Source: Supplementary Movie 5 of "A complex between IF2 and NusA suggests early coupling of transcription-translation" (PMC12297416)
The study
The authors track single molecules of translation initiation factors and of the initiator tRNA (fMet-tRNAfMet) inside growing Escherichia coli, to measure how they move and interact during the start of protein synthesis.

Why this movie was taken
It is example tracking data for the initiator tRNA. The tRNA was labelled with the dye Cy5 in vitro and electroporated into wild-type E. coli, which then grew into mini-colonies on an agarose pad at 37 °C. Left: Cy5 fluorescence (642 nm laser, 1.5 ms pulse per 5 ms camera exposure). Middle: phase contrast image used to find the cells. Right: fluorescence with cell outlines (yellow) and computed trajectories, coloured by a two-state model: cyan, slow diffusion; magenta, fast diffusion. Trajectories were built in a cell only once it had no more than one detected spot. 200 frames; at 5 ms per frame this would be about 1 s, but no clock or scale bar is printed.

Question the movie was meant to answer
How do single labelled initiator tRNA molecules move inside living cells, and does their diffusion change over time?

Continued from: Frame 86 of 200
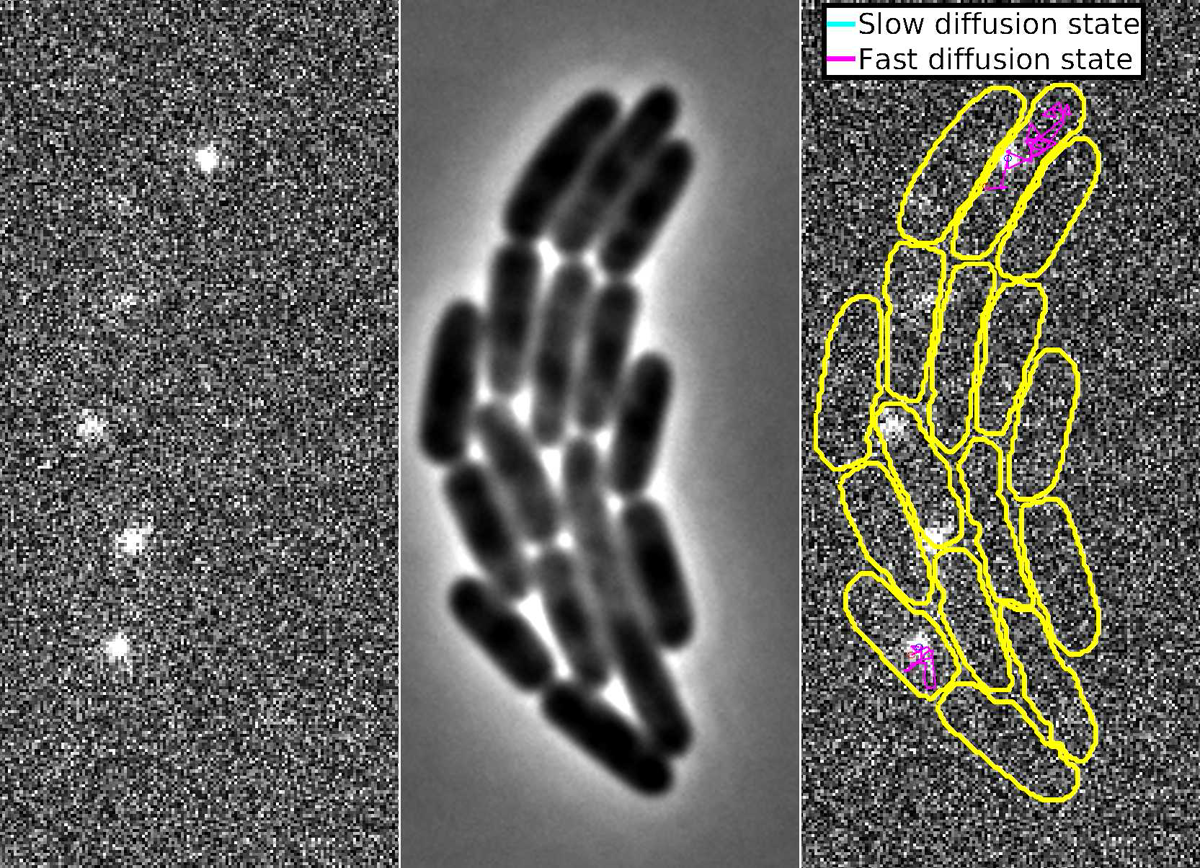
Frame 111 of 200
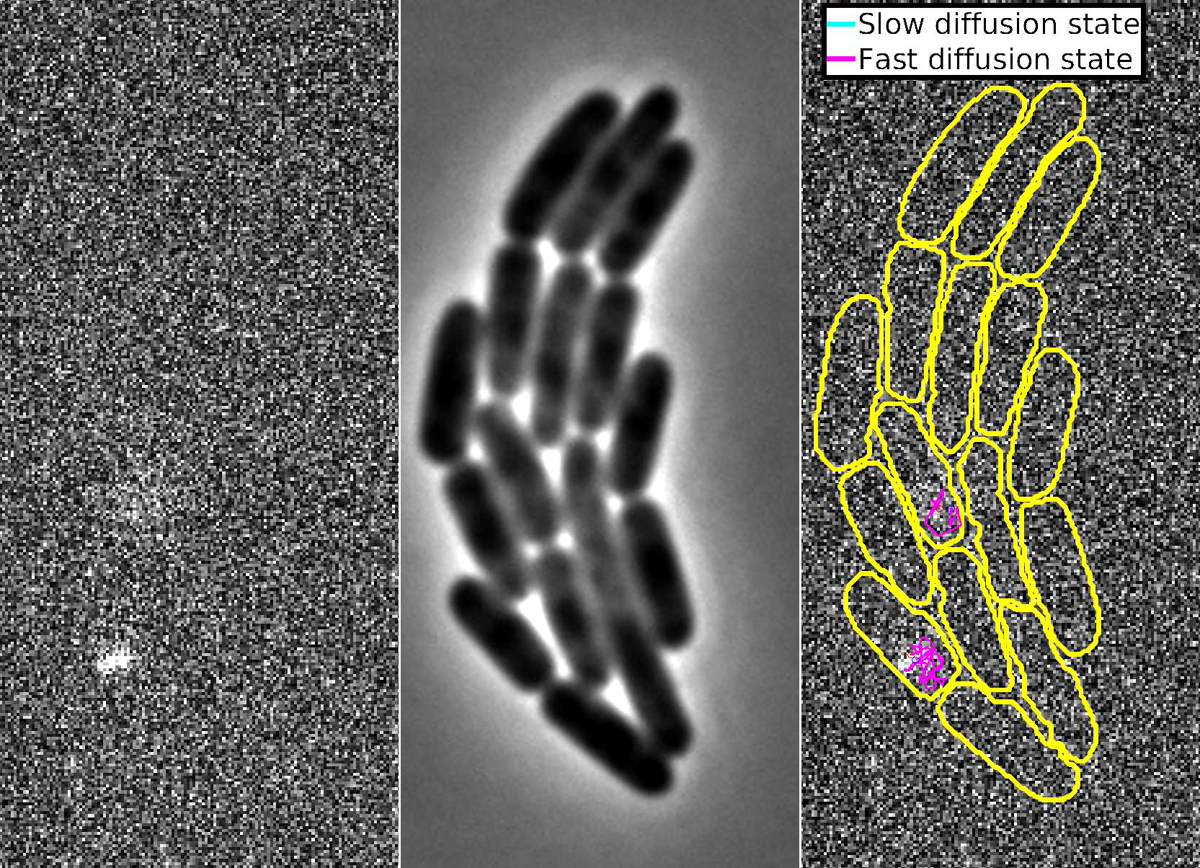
Initiator tRNA in the two cells that still carry signal wanders within limited polar regions rather than sitting on a ribosome throughout these roughly 125 ms. In the lower-left cell, the tracked tRNA keeps recrossing the inner half of the cell, alternating between compact spot and haze and ending elongated, as if caught moving during the pulse. Its track is still scored fast, which weakens last note's case for restraint. Yet it has stayed in this half far longer than other tRNAs took to cross most of a cell, so repeated, very brief ribosome contacts or crowding by the nucleoid could be slowing its escape.

In the cell below the multi-labelled cell, the outer label disappears, making the inner one trackable. That slow candidate is now scored fast too: it loops near the inner pole, then blurs to haze.

The middle top cell's tRNA blurs to a faint haze and vanishes with its track within about 10 ms, probably by bleaching, though defocus is possible. The labelled pool is nearly exhausted, and neither remaining track has a slow stretch.

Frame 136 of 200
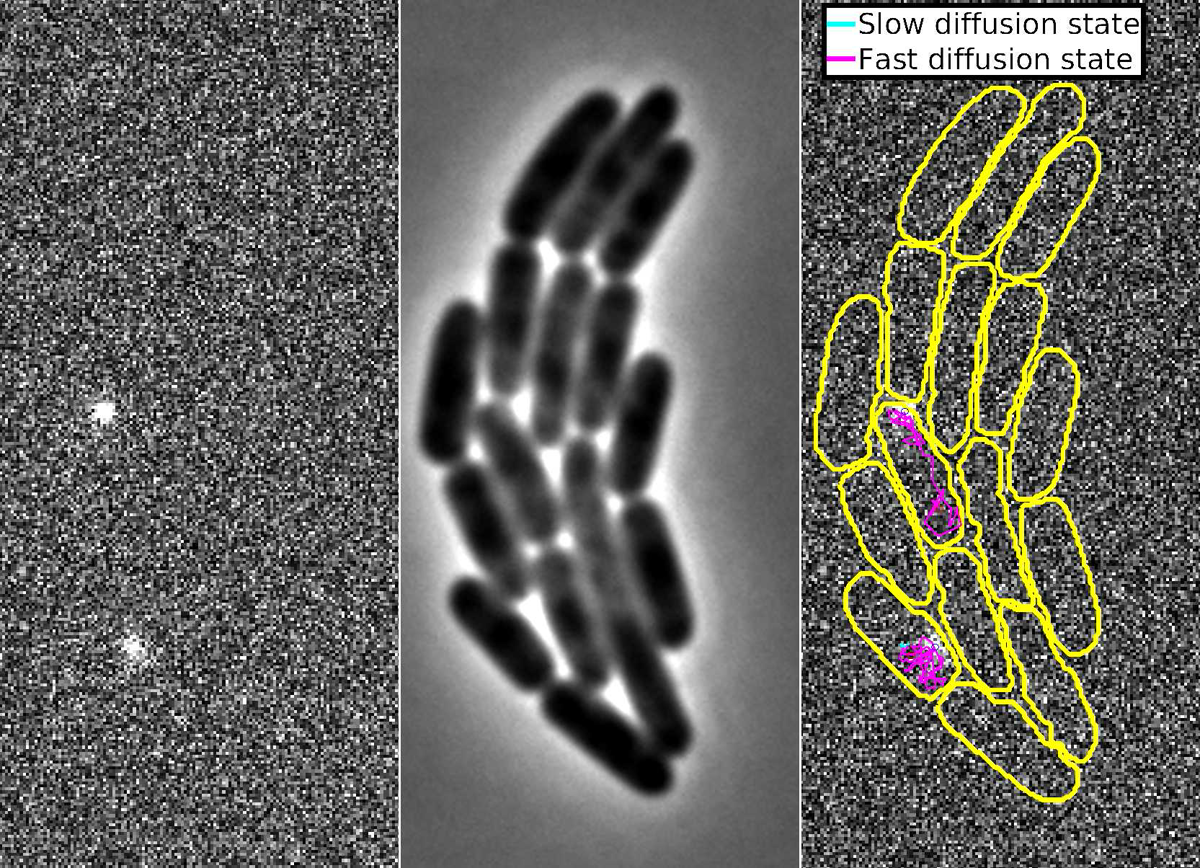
Initiator tRNA in the lower-left cell switches from fast to slow in the middle of a long single-molecule track, the clearest such change so far. Its Cy5 spot moves toward mid-cell and then stays within about a fifth of the cell's width from about frame 118 to 133, roughly 75 ms, while the track gains a short slow stretch there. Within the next three exposures it jumps inward by about half a cell width, as if mobile again. Transient association with a 30S subunit or an initiating ribosome, followed by release, would explain this. In earlier tracking of Cy5-labelled initiator tRNA, the slow state was read as finishing initiation plus the first elongation cycle, and lasted on average less than the roughly 0.11 s of an elongator tRNA (PMC7936356), so a stay of this length is plausible. Cy5 alone cannot show the partner, however, and a short run of small steps could still be misassigned.

In the cell below the multi-labelled cell, the tRNA leaves the inner pole and travels to the opposite pole within about 40 ms, so my "limited polar region" there was only a temporary stay. It then wanders locally for some 85 ms, still compact, but is scored fast. That contrast suggests that staying near a pole is not enough to indicate binding.

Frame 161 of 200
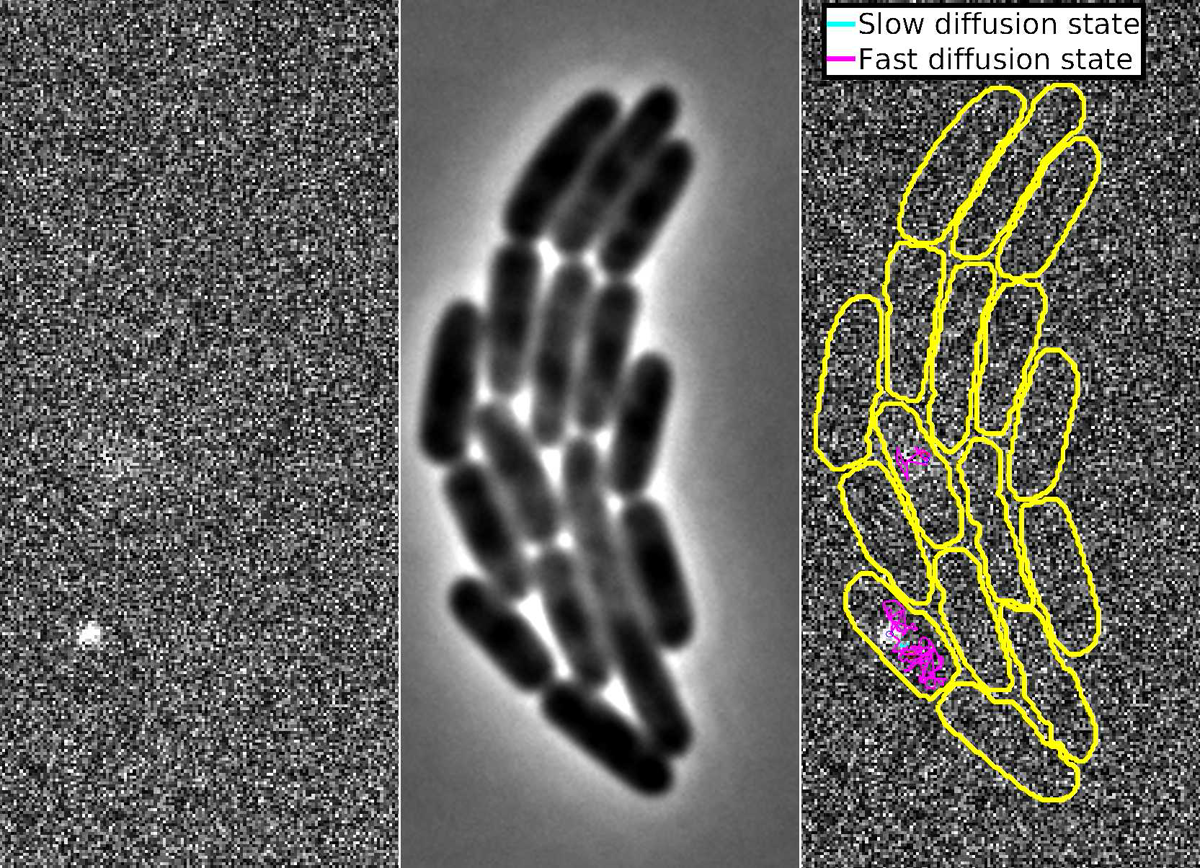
Initiator tRNA in the lower-left cell is mobile again, so the slow episode was transient. Over these roughly 125 ms its Cy5 label leaves the inner half, passes mid-cell toward the outer pole, turns back, fades almost completely and reappears sharp near a side wall. The track's extension into the outer half is scored fast, with no clear new slow stretch. This supports my reading of brief association and release, although misassigned small steps remain possible. Its escape shows that the earlier restriction to one half was temporary, so a lasting nucleoid barrier is unlikely. If the tRNA was bound, so short a stay could be completed initiation, after which elongation expels it, or a failed attempt; Cy5 cannot tell which.

In the cell below the multi-labelled cell, the tRNA blurs and loses its track, then sharpens between the outer pole and mid-cell, starting another fast track before blurring again. The persisting haze favours defocus or rapid motion over bleaching.

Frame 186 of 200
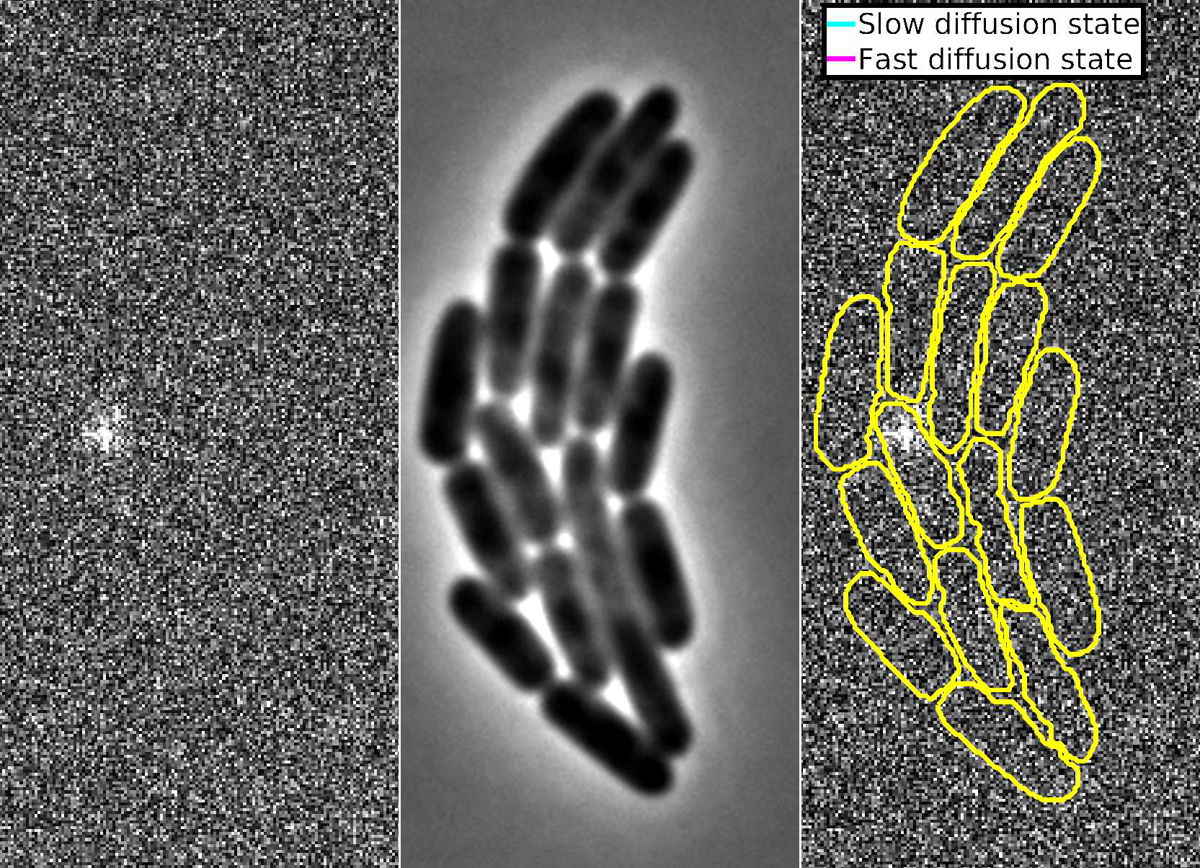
Initiator tRNA is down to one visible molecule, and it is still scored fast over these roughly 125 ms. In the lower-left cell, the label goes from the side wall in the outer half back across mid-cell into the inner half within about 20 ms, confirming that it is mobile after its slow episode. It then vanishes with its track within the next 20 ms and does not return, so bleaching of a single Cy5 dye is likeliest. That ends the one long trace that ran fast, slow and fast again, and leaves unknown whether this tRNA would bind again.

In the cell below the multi-labelled cell, the tRNA returns sharp at the outer pole, then wanders between pole tip and side wall, staying in that end of the cell throughout. The fast score favours roaming under the confining cap over stable ribosome binding, though very brief contacts remain possible. Its signal finally breaks into haze and the track ends, but the dye still emits, so rapid motion or defocus, not bleaching, probably ended the track.

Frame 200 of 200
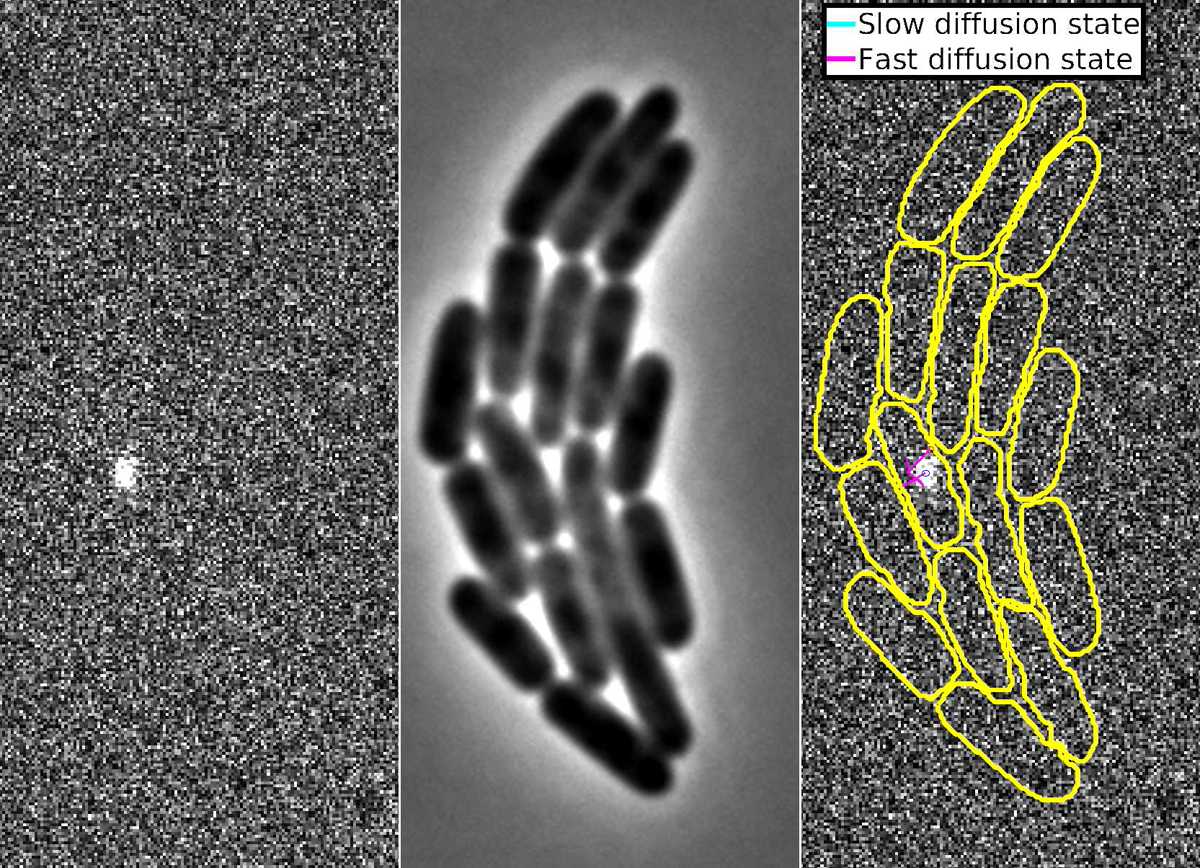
The last visible initiator tRNA resumes its search: in the cell below the multi-labelled cell, it leaves the outer pole and reaches the middle of the cell, still scored fast. Its Cy5 signal nearly disappears, returns as haze at the pole, then sharpens near the side wall toward mid-cell about 10 ms later, roughly a third of the cell's length away. This supports my reading that motion or defocus, not bleaching, ended its previous track. Over the final 35 ms or so, it wanders locally in steps of up to nearly half the cell's width, more like free diffusion near mid-cell than a hold on a ribosome.

Labelled tRNA elsewhere stays dark, probably mostly bleached. Across the movie, mobile tracked tRNAs were predominantly fast. Slow scores came from three places: the fixed polar spot for about 0.25 s, a few uncertain steps in the interior cell, and one stay of roughly 75 ms in the lower-left cell, bounded by fast motion. That suits a mainly free or small-complex pool with transient ribosome association, but bleaching, track breaks and so few molecules prevent any estimate of bound fraction or dwell time.

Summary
Initiator tRNA searches the cytoplasm, binds a small ribosomal subunit to begin translation, and leaves after elongation starts. Cy5 follows the tRNA but not its partner or charge state.

At the start, many cells of the mini-colony held several labelled tRNAs, which rearranged within about 10 ms. As labels disappeared, probably mostly by bleaching, more cells became trackable. Tracked tRNAs that moved were scored fast almost throughout, turning back at poles and crossing much of a cell within tens of milliseconds.

Slow scores appeared in three places. A bright spot fixed at the pole of one edge cell lasted about 0.33 s and was scored slow once it was tracked (frames 14–64). The interior cell's returning label was scored slow for a few steps (about frames 41–43), then fast. In the lower-left cell, one tRNA slowed for roughly 75 ms (about 0.59–0.66 s), then moved through both halves of the cell and vanished by about 0.84 s. The last fits brief ribosome association and release, though misassignment is possible. By 1 s, one tRNA remained visible, scored fast. Overall, the mobile tracked pool looks mainly free or in small complexes, as reported for electroporated Cy5-labelled total tRNA in E. coli (PMC5314786).

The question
The movie answers partly. Single initiator tRNAs move mostly by fast, random, wall-confined diffusion: frames 15, 37, 86 and 200 show fast tracks in different cells, and frames 114–120 capture travel between poles. Diffusion can change over time, but the good evidence is one molecule. In the lower-left cell, fast motion gives way to a slow segment around frames 118–133, then fast motion returns from about frame 134. The interior cell's slow-to-fast change rests on three steps of a hazy spot.

What slowed them is inferred, not seen. In earlier work, the slow state of this tRNA was read as finishing initiation plus the first elongation cycle, lasting on average less than about 0.11 s (PMC7936356), which the 75 ms stay fits. Tracks came only from sparsely labelled cells and were cut by bleaching, blur and defocus, so the movie cannot give a bound fraction, a dwell time or the outcome of binding.

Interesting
1. The polar spot supplied most of the movie's slow-scored time, yet may not be ordinary initiation. It began at more than twice the brightness of a single dye, dimmed to about one dye by frame 39, blinked off at frame 65, returned at frame 66 and was gone by frame 67. Its place held to within a few hundredths of a cell width. It could be several tRNAs in an aggregate or on an anchored polyribosome, or dye stuck at the pole. Stillness alone does not decide: in the companion 30S movie, some slow-scored subunits also barely move. A ribosome marker and free-dye or non-initiator tRNA controls would help.

2. Several tRNAs lingered near poles, then left while scored fast. Ribosome-rich polar cytoplasm might delay them through very brief contacts, but confinement by the cap alone may suffice; I have low confidence in binding. Simulated diffusion in the measured outlines, nucleoid staining and initiation inhibitors could separate these.

3. Neighbouring cells began with very different labelled tRNA loads. Chance partitioning at division probably explains this, with moderate confidence, although unequal uptake or degradation could contribute. Imaging lineages from the first division after electroporation and comparing sister counts with random partitioning would test it.

